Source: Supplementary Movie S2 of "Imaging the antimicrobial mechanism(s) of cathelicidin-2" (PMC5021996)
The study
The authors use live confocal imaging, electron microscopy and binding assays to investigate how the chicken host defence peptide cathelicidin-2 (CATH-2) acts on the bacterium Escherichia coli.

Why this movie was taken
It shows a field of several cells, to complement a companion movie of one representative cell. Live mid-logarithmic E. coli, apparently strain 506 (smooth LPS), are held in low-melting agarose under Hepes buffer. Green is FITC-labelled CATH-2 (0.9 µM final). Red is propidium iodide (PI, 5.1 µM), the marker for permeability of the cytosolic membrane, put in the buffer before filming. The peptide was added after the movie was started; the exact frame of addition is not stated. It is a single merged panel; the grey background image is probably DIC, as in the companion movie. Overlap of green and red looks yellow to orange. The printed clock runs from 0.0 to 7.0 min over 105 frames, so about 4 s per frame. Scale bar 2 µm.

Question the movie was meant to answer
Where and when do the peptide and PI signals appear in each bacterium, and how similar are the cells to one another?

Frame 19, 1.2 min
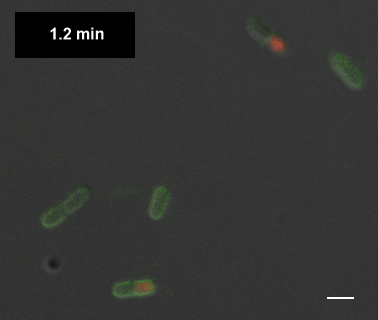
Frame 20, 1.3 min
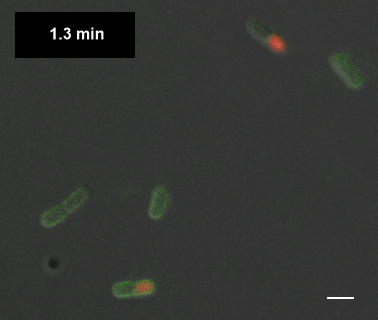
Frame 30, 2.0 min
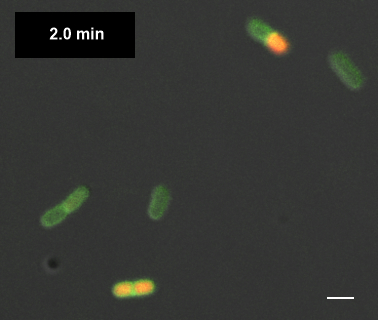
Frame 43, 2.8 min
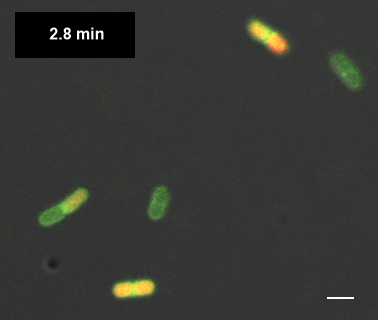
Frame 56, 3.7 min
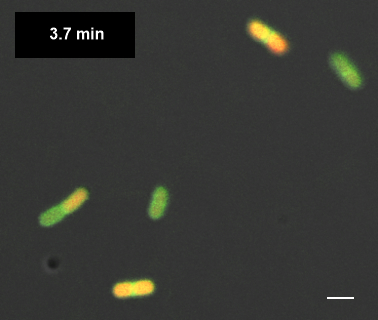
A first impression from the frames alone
Two entry patterns: PI ahead of peptide in the first failures, interior peptide ahead of PI in later ones. The first daughters to fail in the lower and far dividing cells fill with PI quickly while peptide lags. The far cell's second daughter, both undivided rods and both daughters of the third cell show raised interior peptide signal before clear PI. The far cell shows both orders within one pair of sisters. A large sudden defect admitting small PI faster than peptide, versus small defects or translocation that pass peptide first, would explain this. That is an inference. Peptide on the upper and lower cell surfaces, focus change, and the PI detection threshold could mimic peptide-first entry.

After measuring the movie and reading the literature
Peptide-to-dye delay varies between bacteria
In one recording of five E. coli cells (eight compartments) under a fluorescent defence peptide, two compartments start taking in peptide and a membrane-damage dye together and fill with dye faster, while five fill substantially with peptide before the dye appears and one is in between.

Two tests this claim needs could not be run: an independent movie (S1 proved to be the same lower cell, noise correlation 0.60 at a one-frame offset) and a leakage marker of known size. One test came out against my first explanation and changed it.

The observation stands, with a narrower meaning. After separating channels and splitting each green cross-section into rim and filled parts, the eight compartments of five cells differ strongly. At one common PI level, interior peptide is 4% and 6% of plateau in the first two sisters to fail, 25% in the lower cell's second sister, and 59-92% in the other five. Shared gain cannot produce that spread. In the two early sisters the first signs of both molecules tie within one 4 s frame; PI then merely fills faster. So 'PI ahead' is filling, not proven earlier entry, and clipped PI blurs half-rise times. Peptide-first is clear in five compartments; the extreme changed from hollow to filled well before PI at frame 52. A clear contrast between sisters occurs in one of three dividing cells. A small DIC change in cell 4 keeps a focus effect possible.

I had favoured a race: peptide seeping into all compartments on one clock, PI entering at random. Comparing compartments at the same frame refutes a common clock: some hold far more peptide than intact neighbours just before PI, and one intact compartment holds more than two that are failing. Instead, six of eight show their own break to faster peptide influx 2 to 33 frames before PI, and two show it together with PI. A two-step loss of barrier, peptide first and PI after a variable delay, fits best. The first reader's small-then-large defect idea is one mechanism for it, untested; the far cell's second sister, peptide-first but with a fast PI rise, speaks against a simple form. PI masked by peptide on nucleic acid and limited peptide supply remain open.

The paper states peptide before PI in all cells, citing this movie. That agrees with six of eight compartments; two show no lead. Its Fig. 2a shows PI in the right sister at 69 s, before the quoted 93 s. Fig. 6 and Supplementary Fig. S5 do not test order per E. coli 506 cell.

Nearest work gives one order per peptide: after damage for nona-arginine, together for LL-37, before for PuroA in yeast. Scattered sudden LL37 entry is known. What is left as new is the spread of delays within one field, on five cells.

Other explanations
1. First reader's version: one large sudden defect in early failures, small peptide-passing defects or translocation in later ones. This is a specific mechanism within the two-step account (perhaps 20%). For: PI 20-to-120 rise takes 2.4, 4.0, 6.0 frames in 1b, 5b, 5a but 15-27 in 2, 3, 4a, 4b. Against: 1a is peptide-first yet fast (6.8); 5a is intermediate; rise time v peptide fraction is not significant (Spearman 0.69, p = 0.06). No size marker, so defect size is untested.
2. Common-clock race between slow peptide entry and random PI failure (about 10%, lowered from 60%). For: peptide fraction rises with PI onset (Spearman 0.98, n = 8 non-independent compartments, largely expected from any rising curve). Against: the same-frame comparison failed.
3. PI masked by peptide already on nucleic acid, or quenching, so leakage began before PI showed (about 18%). For: delayed, slow PI after heavy peptide filling; FITC-PuroA shows nucleic-acid and PI-linked lifetime quenching (PMC5333355). Against: late compartments reach the same clipped PI level in the end. Not excluded; no test possible here.
4. Optical or display effect: upper/lower surface peptide, focus, PI black level or gain (about 12%). For: clipped red; cell 1 has a dim odd rim before failure; cell 4's DIC change. Against: checks (rim-to-full change, stable ranking across thresholds, one shared gain).
5. Supply and binding rather than pore size explain slow peptide filling in 1b and 5b (0.9 µM peptide v 5.1 µM PI, peptide depleted by binding). Untested, compatible with the above, and enough alone to explain 'PI ahead' there. Remaining about 10% other.

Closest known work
NEAREST: PMC5021996 (source, opened): peptide before PI claimed for all cells. New here: measured per-compartment delays, with no peptide lead in 2 of 8 and a clear sister contrast in 1 of 3 dividing cells.
PMC5663982 (opened, passages; same group, S. aureus): FITC-CATH-2 binds first, PI minutes later; no mixed order in passages read.
PMC11292251 (opened, passages): nona-arginine enters single E. coli after calcein leakage; a lactoferricin fragment without damage; warns that detection sensitivity affects apparent order. One order per peptide.
PMC6298785 (opened, passages): abrupt LL37 entry into single E. coli spread over ~30 min; matches the heterogeneous sudden entry, no permeability dye compared in passages read.
PMC11774018 (opened, passages): larger cells die earlier with LL37.
PMC6338858 (opened, passages): LL-37 enters the cytoplasm at the moment of permeabilization.
PMC5509375 (opened, passages): LL-37 attacks septating cells first.
PMC5333355 (opened, passages): FITC-PuroA inside Candida 25-45 min before PI.
PMC9352351: abstract opening only.

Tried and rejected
Common-clock race: my first preference, demoted after the same-frame test failed. 'Interior peptide starts at frames 18-23 in every still-intact compartment' was withdrawn: 1b and 5b are already PI-positive at 18, so it applies to 6 of 8, and the early creep is much slower than the later break. A check discarded (region merged both sisters on the septum; replaced by). S1 as an independent repeat rejected. Global green jumps: frame 26-27 is in 4b only and 42-43 is clear in rod 2 only, but the two rods break within about 3 frames of each other (39-42), so a shared cause for those two is not excluded. Neighbour glare in 4a and 1a rejected. Two sharp classes rejected (5a intermediate).

